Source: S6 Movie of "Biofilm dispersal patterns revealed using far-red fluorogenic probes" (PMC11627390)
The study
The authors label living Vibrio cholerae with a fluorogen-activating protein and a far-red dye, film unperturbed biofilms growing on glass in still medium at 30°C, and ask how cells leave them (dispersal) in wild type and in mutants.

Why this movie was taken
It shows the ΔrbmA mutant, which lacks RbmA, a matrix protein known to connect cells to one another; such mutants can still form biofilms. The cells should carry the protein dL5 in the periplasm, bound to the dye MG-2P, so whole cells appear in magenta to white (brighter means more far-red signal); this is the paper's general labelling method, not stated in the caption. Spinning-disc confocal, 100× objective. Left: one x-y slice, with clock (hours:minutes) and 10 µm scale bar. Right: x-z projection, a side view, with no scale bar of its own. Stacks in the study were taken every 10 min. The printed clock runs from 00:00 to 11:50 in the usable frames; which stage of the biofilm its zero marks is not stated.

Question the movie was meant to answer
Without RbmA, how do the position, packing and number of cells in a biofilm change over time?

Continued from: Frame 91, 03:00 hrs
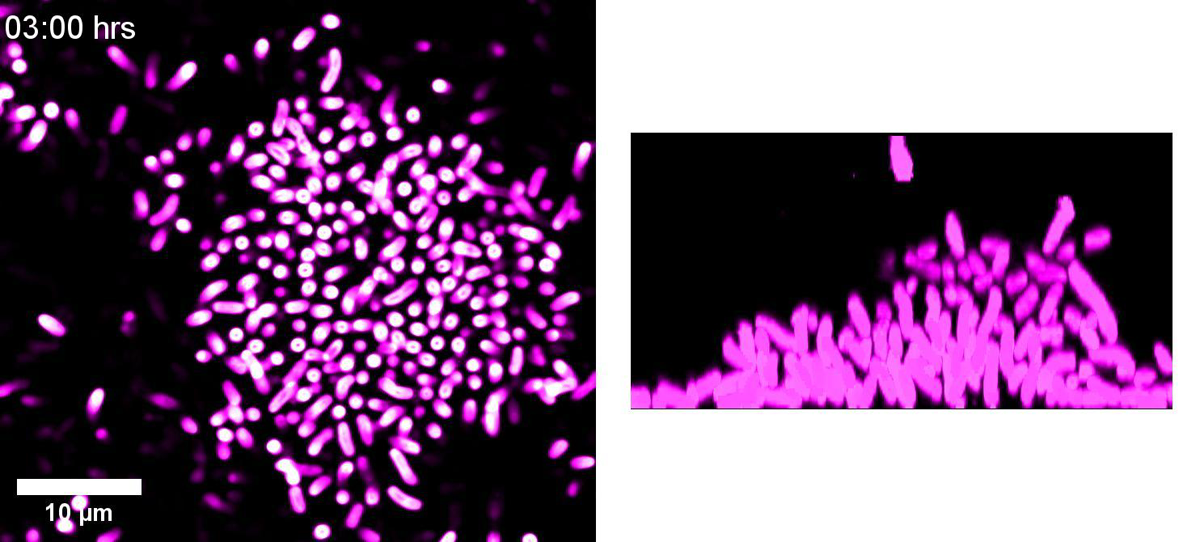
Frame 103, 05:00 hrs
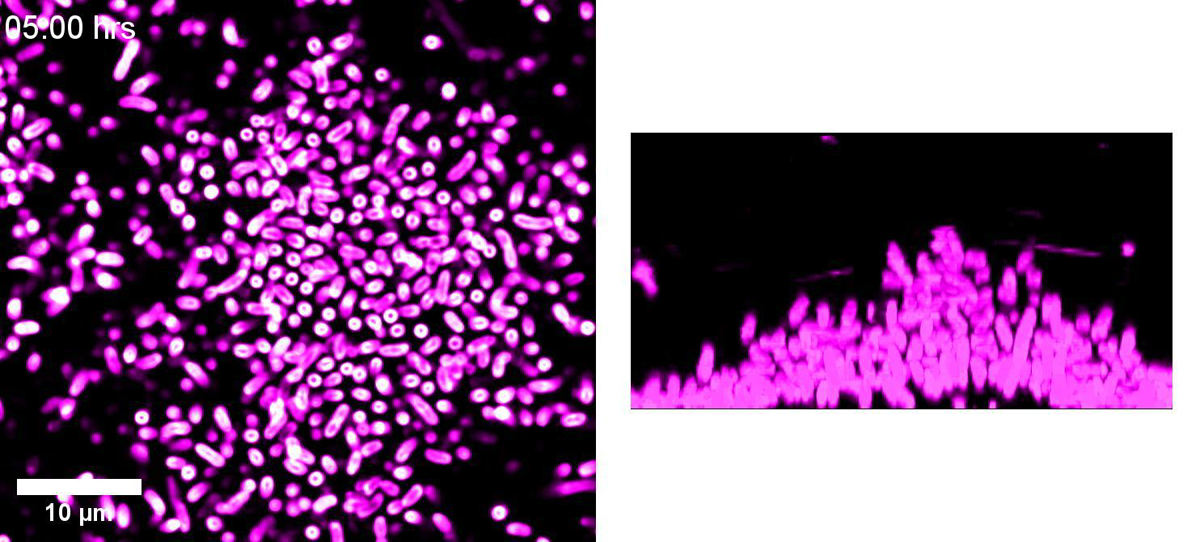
This replayed stretch is again net growth, with the mutant gaining cells mainly around the mound rather than on top of it. The ground beside it stays sparse until about 03:40, then its cell count in the slice roughly doubles by 05:00. Division alone could nearly supply that over 80 minutes, but many newcomers lie at mixed angles without keeping their places, so arrivals may add to local growth. Cells rising into the slice from below could contribute too.

The steady summit height hides shedding or slipping at the top: the projecting column on one shoulder disappears by 04:00, and the crown is a narrow peak by 05:00 while the lower flanks thicken. The base changes as well. Cells under the core lose contact with the glass over more than half its breadth by 05:00, while the flanks cover theirs, so the mound increasingly rests on its edge.

Upright cells at the rim differ in how long they hold. One keeps its place from 03:00 to 04:00 but is gone from the slice by 04:20, whereas a neighbouring pair stays through 05:00. Basal hold is thus probably uneven or limited in duration, though tilting could also explain that loss.

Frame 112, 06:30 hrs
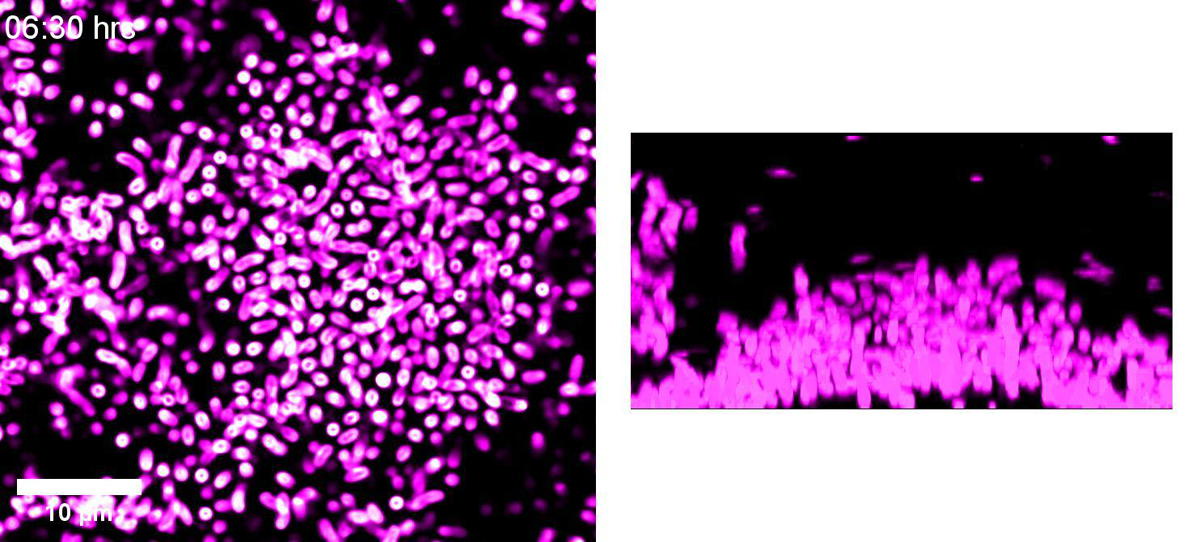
The mutant again redistributes cells from a narrow crown into a broad dome, and this replay suggests that its top is lost piecemeal. Much of the 05:30 peak height comes from a few projecting cells, some gone by 05:40. One shoulder fills by 06:00 to 06:20, and most of the remaining crown flattens by 06:30. Cells there probably slip or detach one by one because they have little hold on their neighbours, while upright cells in the core mostly keep their order even though fewer than half of them reach the glass.

Beside the mound, cell number is almost level from 05:20 to 05:50 and then rises gently to 06:30. Few of these cells keep their places from one step to the next, so arrivals and departures probably go on beneath the steady total, along with division.

The tangle at 06:20 lies several micrometres nearer the mound at 06:30, so it moved or was replaced. Weak mutual cohesion without firm anchoring would explain either, though its source remains unknown.

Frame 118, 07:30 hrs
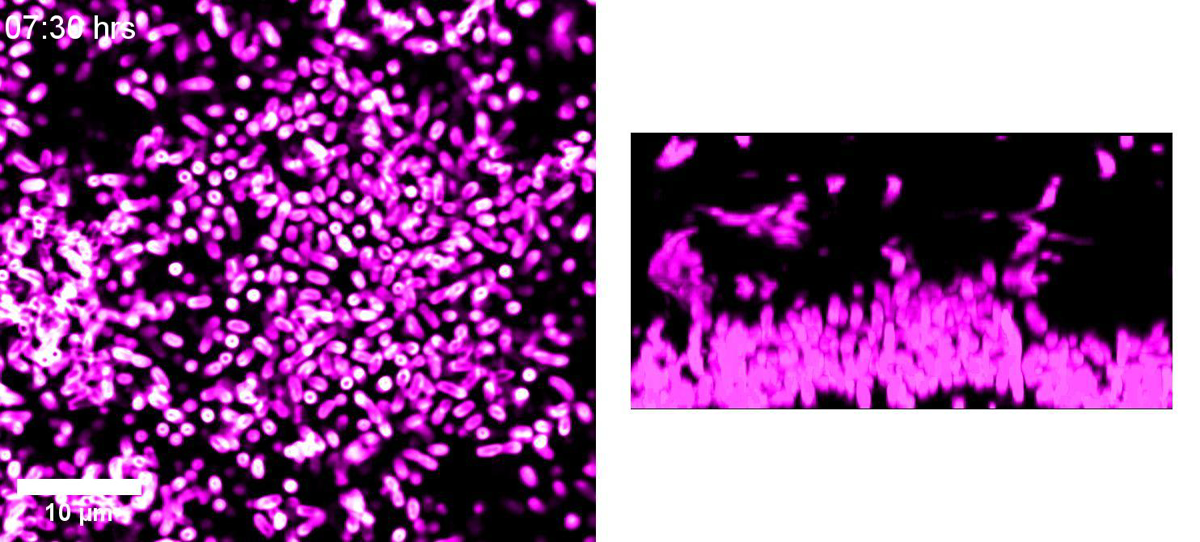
The mutant's lawn gains cells too quickly here for division alone. The low ground beside the mound is a thin layer at 06:40, then fills to nearly twice that depth with largely upright cells by 07:00. A clump comes to rest there at 06:50, so it probably shed cells into the lawn, while cells pushed off the mound could have slid in too. After 07:00 that layer changes little.

The clump itself lasts longer than passing debris would. It stays beside the mound from 06:50 to 07:30, thinning and then broadening into a stalked tangle, with jagged outlines from 07:20 that suggest cells wobbling on weak tethers. Cells may also have joined it.

On the opposite shoulder, cells project loosely at 07:20 and strands rise above the same place at 07:30, perhaps the start of lift-off, though passing cells could look alike. The tall flank rod just beneath holds its place from 07:10 and reaches the glass, consistent with firm hold there and weak hold above; much of the neighbouring core has no such foot.

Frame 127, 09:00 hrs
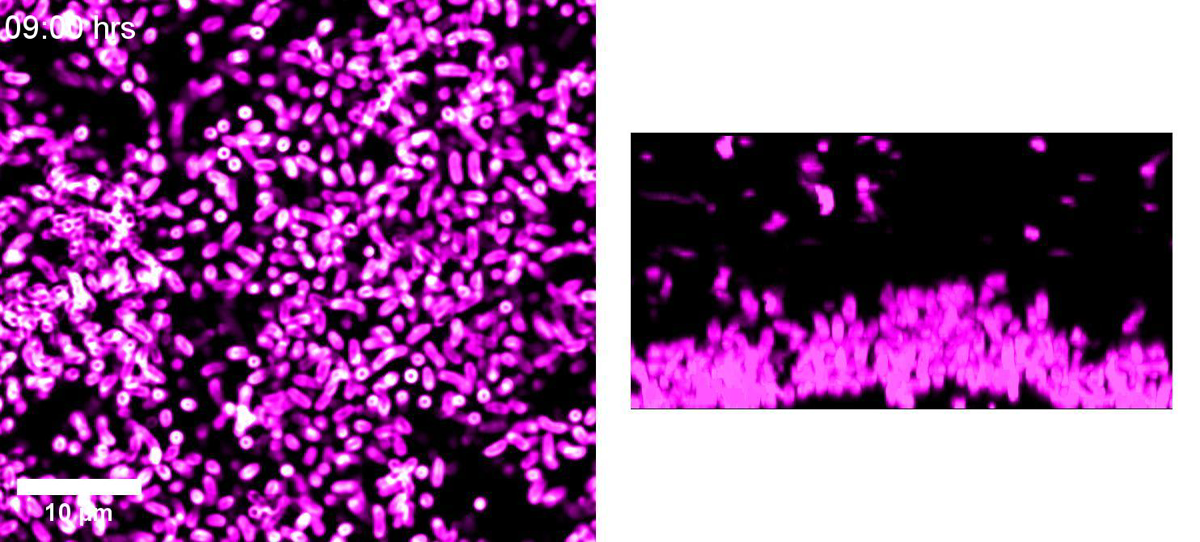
The mutant is in a turnover phase: its mound sinks only slightly while the lawn beside it gains and loses cells within tens of minutes. Most of the stalked tangle goes by 07:40 and the rest by 08:00, leaving that part of the lawn low. A column of cells hangs over it at 08:20. As the column disappears, the lawn below thickens with cells at mixed angles by 08:30 and stays thick at 08:40, so part of the column probably settled, although other arrivals could explain it.

By 09:00 that side is back near its 08:20 height. Such brief gains being shed are expected for cells that cohere weakly and lack a glass anchor, and the number of cells in the slice stays level throughout.

The strands over the opposite shoulder vanish by 07:40 without the summit visibly sinking, so any lift-off was small. The flank rod beneath keeps its place through 08:40, again pointing to firm hold for that cell, even as the core beside it keeps losing contact with the glass.

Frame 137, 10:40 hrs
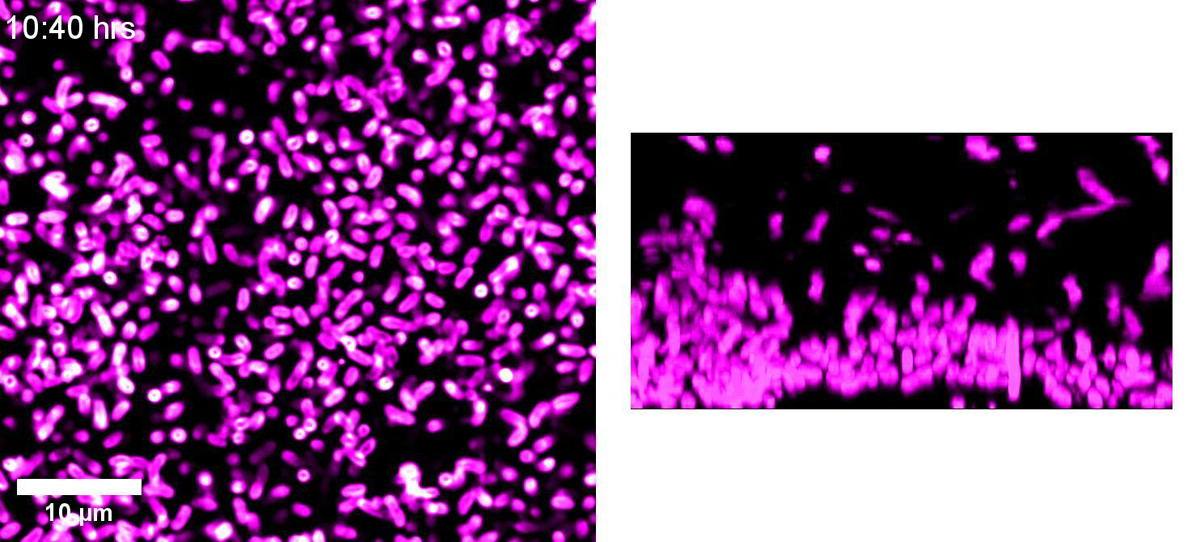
The mutant mound is losing cells gradually, while the lawn beside it receives a large aggregate. The summit is slightly lower by 09:30 and sinks a little further in small steps to 10:40. Underneath, cells let go of the glass faster: contact falls from about a third of the core's breadth at 09:00 to about 15% by 10:00, so the mound is being undermined for most of an hour before its cell number drops. In the study's other strains the base stays filled throughout. By 10:40 the core is sparser, and more cells and clumps float just above it, consistent with detachment, though passing cells would look alike.

The raft probably came from elsewhere. A loose column hangs at that edge by 09:30 and a raft by 09:40, and the lawn beneath it at 09:50 is no thinner than before, so it hardly supplied so many cells. Some of the raft's cells stand upright and parallel, perhaps because it is a detached piece of biofilm, or because free polysaccharide packs uncoated cells side by side, as in other ΔrbmA cultures (PMC11695861); axial blur exaggerates this. By 10:10 it rests on the lawn, spreads by 10:20, and sheds much of its top by 10:40. The flank rod keeps its place throughout as neighbours loosen.

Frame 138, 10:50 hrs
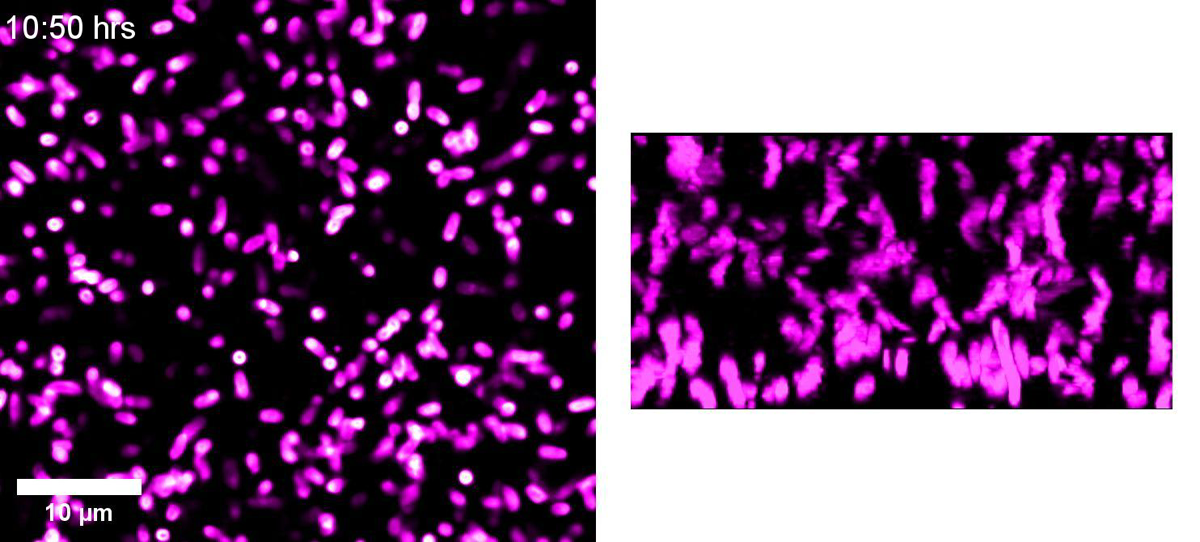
The mutant population again comes apart in this replayed 10-minute step, far faster than the slow sinking before it, which points to a sudden loss of hold. Cells in the slice fall by nearly half and almost none of the core's pattern survives the step. Probably cells that had lost their matrix coat, on a mound already undermined at the glass, let go together, though a fluid disturbance remains possible.

Much of the failure is at the glass. The settled pile is gone apart from scattered basal cells, and a compact remnant of the mound now hangs over a mostly cleared base. Only a few cells keep their places: the flank rod keeps its foot as its top leans, and a short upright cell and its thinner partner stay after those beneath them vanish, perhaps held by residual matrix.

The medium filling to the top of the imaged depth says less about lift-off. The same change happens in the wild type and the other mutants without their cores letting go, so it probably marks planktonic cells ceasing to swim. The slice holds mostly single cells and small clusters, and the jagged columns are probably such slow cells moving during the stack.

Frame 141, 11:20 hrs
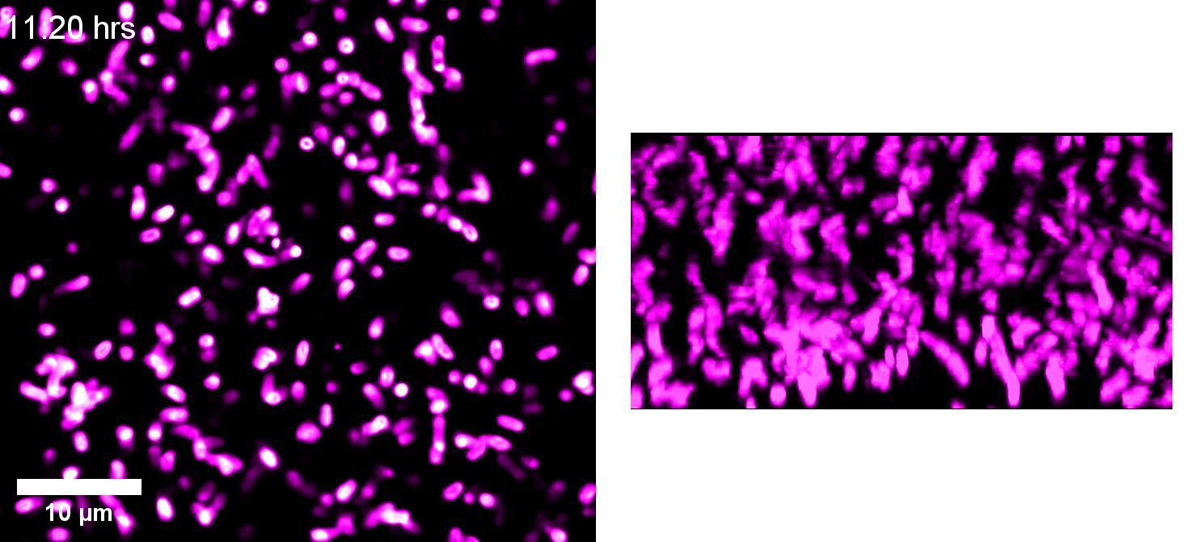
The mutant's cells stay detached, and the suspension above the glass keeps fluctuating. The upper medium thins on one side at 11:00, then fills by 11:10 and stays full at 11:20, although the slice stays about as sparse and few cells remain at the base to release. Planktonic cells that have slowed, and cells drifting in from nearby biofilms, could both explain that. Swimmers cross a plane too fast to register fully, whereas slow cells, jagged at 11:10, are imaged repeatedly, so the fuller medium need not mean more cells.

Near the base, a loose dense group shifts sideways after 10:50 and reaches lower by 11:20, perhaps the mound's remnant drifting or cells settling. No ordered layer re-forms.

A few holds last: the flank rod keeps its foot, a short upright pair keeps its place above a dark gap, and a handful of other profiles in the slice also stay fixed. Free cells would drift off within seconds, so unlabelled matrix probably suspends those not touching the glass.

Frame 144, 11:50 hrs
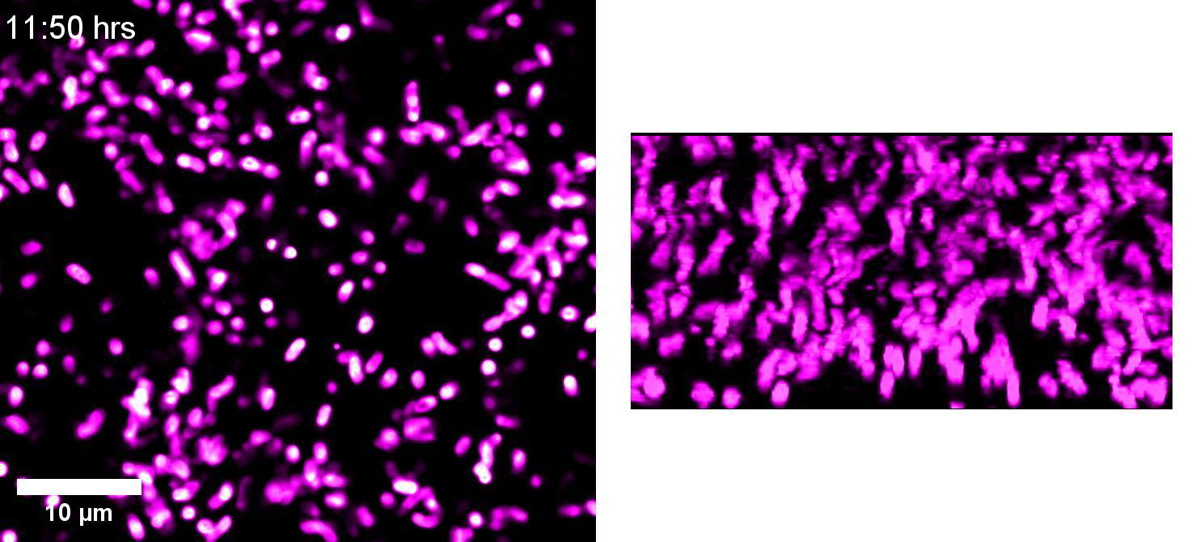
The mutant stays dispersed, with only a few per cent of its cells still fixed and one small group of those now failing. The bright cell atop the flank rod and the thinner cell beside it keep their positions through 11:40, then both are missing at 11:50 while the rod's foot remains. Their disappearance in the same step suggests they shared a weakening patch of matrix, although a passing cluster could have knocked them free.

Other holds outlast them. The short upright pair stays, and in the slice about nine profiles, among some 250 cells, keep their positions from 10:50 to 11:50; two small bright ones are probably this pair seen end-on. One cell, or part of one, also stays at the very base throughout, so attachment to the glass persists in places. Ageing ΔrbmA biofilms in other work likewise keep the minority of cells still coated in polysaccharide when the rest are washed away (PMC11695861).

Elsewhere, cells reshuffle at every step. They crowd near the base by 11:40, some lying flat, yet much of that pile is gone by 11:50. Contact with the glass alone therefore doesn't restore hold, probably because these cells make too little new matrix or adhesin.

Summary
*Vibrio cholerae* without RbmA still builds an ordered biofilm but holds it weakly. At 00:00 a mound of well over a hundred cells has an upright core, probably because growing, anchored cells squeeze one another. Cells increase through about 07:00, and the mound widens more than it rises. From about 01:40 cells under the core begin to lose the glass, and by 05:00 under half its breadth touches. The peak slips or sheds into a broad dome by 06:30, and a surrounding lawn fills by 07:00, partly from arriving clumps. Cell number then levels off while clumps arrive, cohere loosely and leave. From 09:30 the summit sinks slightly and the core comes almost entirely off the glass, while a raft settles on the lawn by 10:10. Cell number first falls at 10:40, and by 10:50 mound and lawn have broken up, probably because starved cells lose their hold on the matrix, though a fluid disturbance remains possible. Cells then form a shifting suspension through 11:50, with only a few fixed.

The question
The movie answers this partly. Position: cells go from one mound (00:00) to a mound within a lawn (09:00), then a suspension throughout the imaged depth (11:50). Packing: it is looser than in the companion strains from the start, upright order loosens into mixed angles and wider gaps by 10:40, and is lost at 10:50. Number: cells in the slice rise about threefold, from roughly 190 to 550, and fall by half between 10:30 and 10:50. That shows loss of attachment rather than departure from the volume. RbmA is dispensable for assembly. In the wild-type movie the core becomes almost motionless and survives, whereas cells here rearrange more and more, so RbmA probably helps retain a remnant. With one biofilm per strain, and different starting sizes, this remains a comparison rather than proof.

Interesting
1. The mound loses its foothold hours before it collapses. Cells touch the glass along about 90% of the core at 00:00, 40% at 05:00 and 15% at 10:00, while the flanks stay attached; the other strains keep a filled base. Cells may be pushed up, leave, or lose signal. Confidence: high for the gap, low for its cause. Test: image the glass interface with labelled Bap1, RbmC and polysaccharide.

2. The medium fills at 10:50 as the mound fails, but it also fills abruptly in wild type, ΔcheY, ΔlapG and ΔrbmB, whose cores stay. Planktonic cells probably stop swimming as nutrients or oxygen run out, so filling is not itself dispersal. Confidence: moderate. Test: film swimming at high speed through this moment and add nutrients back.

3. Aggregates cohere without RbmA, as in the raft that settles by 10:10, with some cells parallel. Free polysaccharide aggregates uncoated ΔrbmA cells this way in other work (PMC11695861). Confidence: moderate for cohesion, low for mechanism. Test: stain the matrix, and mix differently labelled populations to trace where clumps originate.

